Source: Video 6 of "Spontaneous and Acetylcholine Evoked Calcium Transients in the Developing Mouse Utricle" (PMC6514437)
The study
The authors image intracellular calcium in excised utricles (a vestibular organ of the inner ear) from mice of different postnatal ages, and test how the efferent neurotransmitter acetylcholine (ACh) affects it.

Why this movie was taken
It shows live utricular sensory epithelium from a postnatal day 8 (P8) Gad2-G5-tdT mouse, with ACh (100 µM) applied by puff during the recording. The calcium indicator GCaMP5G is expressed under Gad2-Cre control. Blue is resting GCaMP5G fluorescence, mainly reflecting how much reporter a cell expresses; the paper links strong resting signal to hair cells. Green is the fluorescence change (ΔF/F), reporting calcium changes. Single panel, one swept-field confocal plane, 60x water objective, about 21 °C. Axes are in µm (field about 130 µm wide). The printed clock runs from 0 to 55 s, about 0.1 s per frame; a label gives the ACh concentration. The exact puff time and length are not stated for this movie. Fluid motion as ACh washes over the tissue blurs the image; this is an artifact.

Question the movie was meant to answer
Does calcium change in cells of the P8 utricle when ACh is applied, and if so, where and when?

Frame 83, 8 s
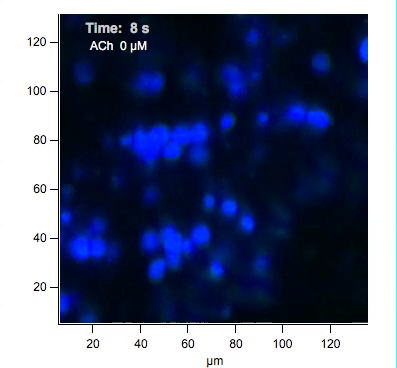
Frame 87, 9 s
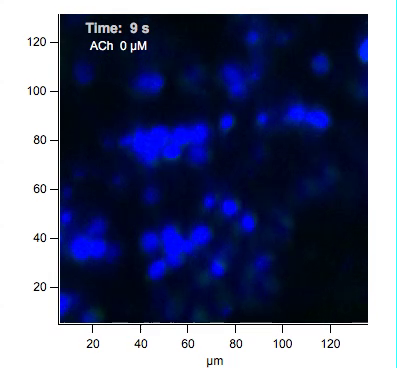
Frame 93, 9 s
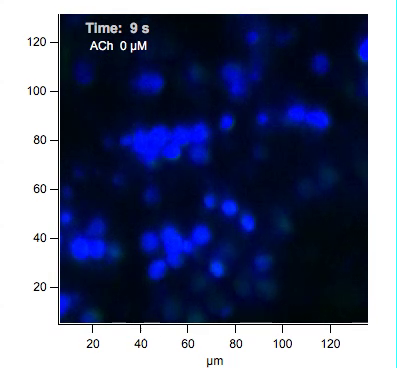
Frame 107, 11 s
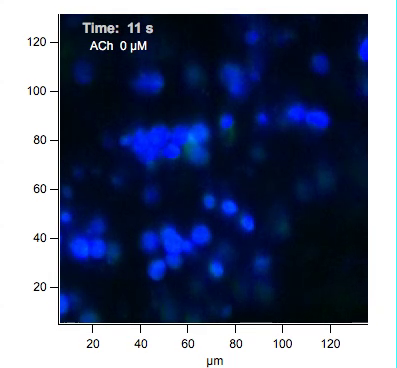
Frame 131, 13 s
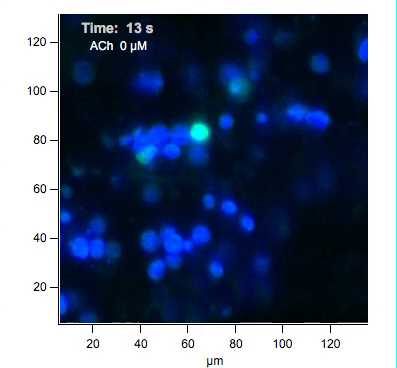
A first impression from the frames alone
A supporting-cell-like wedge fires about 1 s before the hair cell it touches, then switches off as that cell rises. Seen: the wedge lights up from about 9.5 s, brightens for about a second, and fades while the adjacent cell climbs to display maximum. The order and contact are clear. The notes say the wedge also fires without ACh while the hair cell stays flat, so the wedge alone is not sufficient. Inference: ACh could lower the hair cell's threshold so that ATP or potassium from a spontaneously active supporting cell now excites it. The wedge could instead be part of a calyx, or the order could be chance.

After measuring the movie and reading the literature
Small patch lights before its neighbouring hair cell
In one pair seen once after acetylcholine, a small patch lit about 1.4 seconds before the hair cell it touches, but only 1 of 5 such patch events was followed by a jump in a touching hair cell, so the movie does not show that one sets off the other.

What cannot be tested comes first: the movie has one pair, one puff, no blocker and no cell-type stain, so it cannot establish that one cell sets off the other.

What is seen is real but narrower than reported. In the P8 utricle, while the image recovers from the acetylcholine wash, a dim wedge beside the end hair cell starts to light at frame 95-96 and is half-risen at 98. The hair cell breaks upward at 109 and is half-risen at 112: a lead of about 1.4 s, in 1 of 1 event. It is not hair-cell glow, because the opposite side stays at 15-18 while the wedge reads 83-84. "Switching off" is overstated. The wedge fades at about the pace of its own acetylcholine-free event in Video 5, where the hair cell did not jump.

Does such a patch recruit the cell it touches? Over two patches in Videos 5 and 6, a fast jump in a touching hair cell followed 1 of 5 events, and 1 of 3 after acetylcholine. A patch 23 um away starts one frame before the hair cell, which suits a shared stimulus, though that too is a single coincidence. Of five responders examined for a forerunner, this hair cell has a clear one, the upper cell is ambiguous, and three have none. The hair cell does not brighten from the contact side.

Some measurements go the other way. The hair cell's ring score, 81 against a null 95th percentile of 22, is a strong outlier. The second patch also scores 23, during wash recovery. A bright cell beside that patch rose slowly above its pre-wash level, from 41 to 86, and another rose by 10 during the patch's second event. Slow or weak coupling is therefore not excluded.

The source paper already lists acetylcholine-evoked transients in hair cells, calyces and small unidentified domains in this very movie. It reports latencies of 9.7 +/- 7.1 s at P5, so two neighbours 1.4 s apart need no special link. It found no spread between adjacent supporting cells. It does not mention this pair. Figures 3, 5, 6, 7 and 8 were viewed, and none shows it.

In the cochlea, supporting-cell waves precede inner hair cell bursts by about half a second (PMC6077211), so the idea is reasonable. A later study by this group attributes the large utricular ATP responses to putative calyces (PMC8455828).

My reading, at about 70%, is separate responses with scattered delays in cells that touch. Cause, mechanism, the wedge's identity, and whether its event was evoked or spontaneous are untested.

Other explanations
1) ACh-primed local trigger from the wedge to the HC by ATP or potassium (first reader; ~10%, mechanism untested). For: contact, 1.4 s lead, outlier ring score; failure without ACh (0 of 1) is also what gating predicts. Against: after ACh only 1 of 3 domain events was followed by a fast jump in a touching hair cell; no gradient of HC rise from the contact; a distant domain starts with the HC. The authors report no detectable propagation between adjacent utricular supporting cells, which is not a direct test of supporting cell to HC.
2) Wedge is a calyx or afferent ending on this HC, both driven by ACh, with or without signalling between them (~15%; overlaps the best explanation as to identity). For: dim resting signal, complex shape at an HC base as in Figures 3B2 and 5, caption names calyces. Against: it does not enclose the HC and overlaps the dim cell below (that cell rose 16 in the Video 5 event). No stain.
3) Whole sequence is wash, refocus or glare artefact (~5%). For: it starts in wash recovery. Against: local shape, peak above the pre-wash level (84 vs ~42), recurrence in Video 5.

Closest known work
PMC6514437 (opened; source, nearest): same movie and same classes of response; left over is only the order within one pair. PMC8455828 (opened in parts): ATP and ACh transients in neonatal utricle and crista; large utricular ATP responses in putative calyces, small in supporting cells; no propagation between adjacent vestibular support cells; no supporting-cell-to-HC order in the passages read. PMC6077211 (opened in parts; cochlea): supporting-cell waves trigger inner hair cell bursts after 0.52 +/- 0.27 s (12 waves), but bursts also occur without waves and not every wave recruits; same proposed coupling, different organ, many events. PMC7015667 (abstract only): P2RY1-driven potassium efflux depolarises cochlear hair cells. PMC9310783 (abstract only): potassium build-up in the calyx cleft depolarises type I hair cell and afferent.

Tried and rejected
Automatic event detection near the wash gave many false events at frame 92 from refocusing; not used for counts. A first wedge ROI close to the HC was contaminated by HC glow; replaced by a mask farther away. Bright-versus-dim rise counts in Videos 4 and 7 do not test the pair. Rises measured at cl's first Video 6 event are confounded by field recovery (every cell rises 46-53), so slope and level against pre-wash were used. No duplicate frames. An earlier draft called all neighbours of cl flat; that is corrected here.

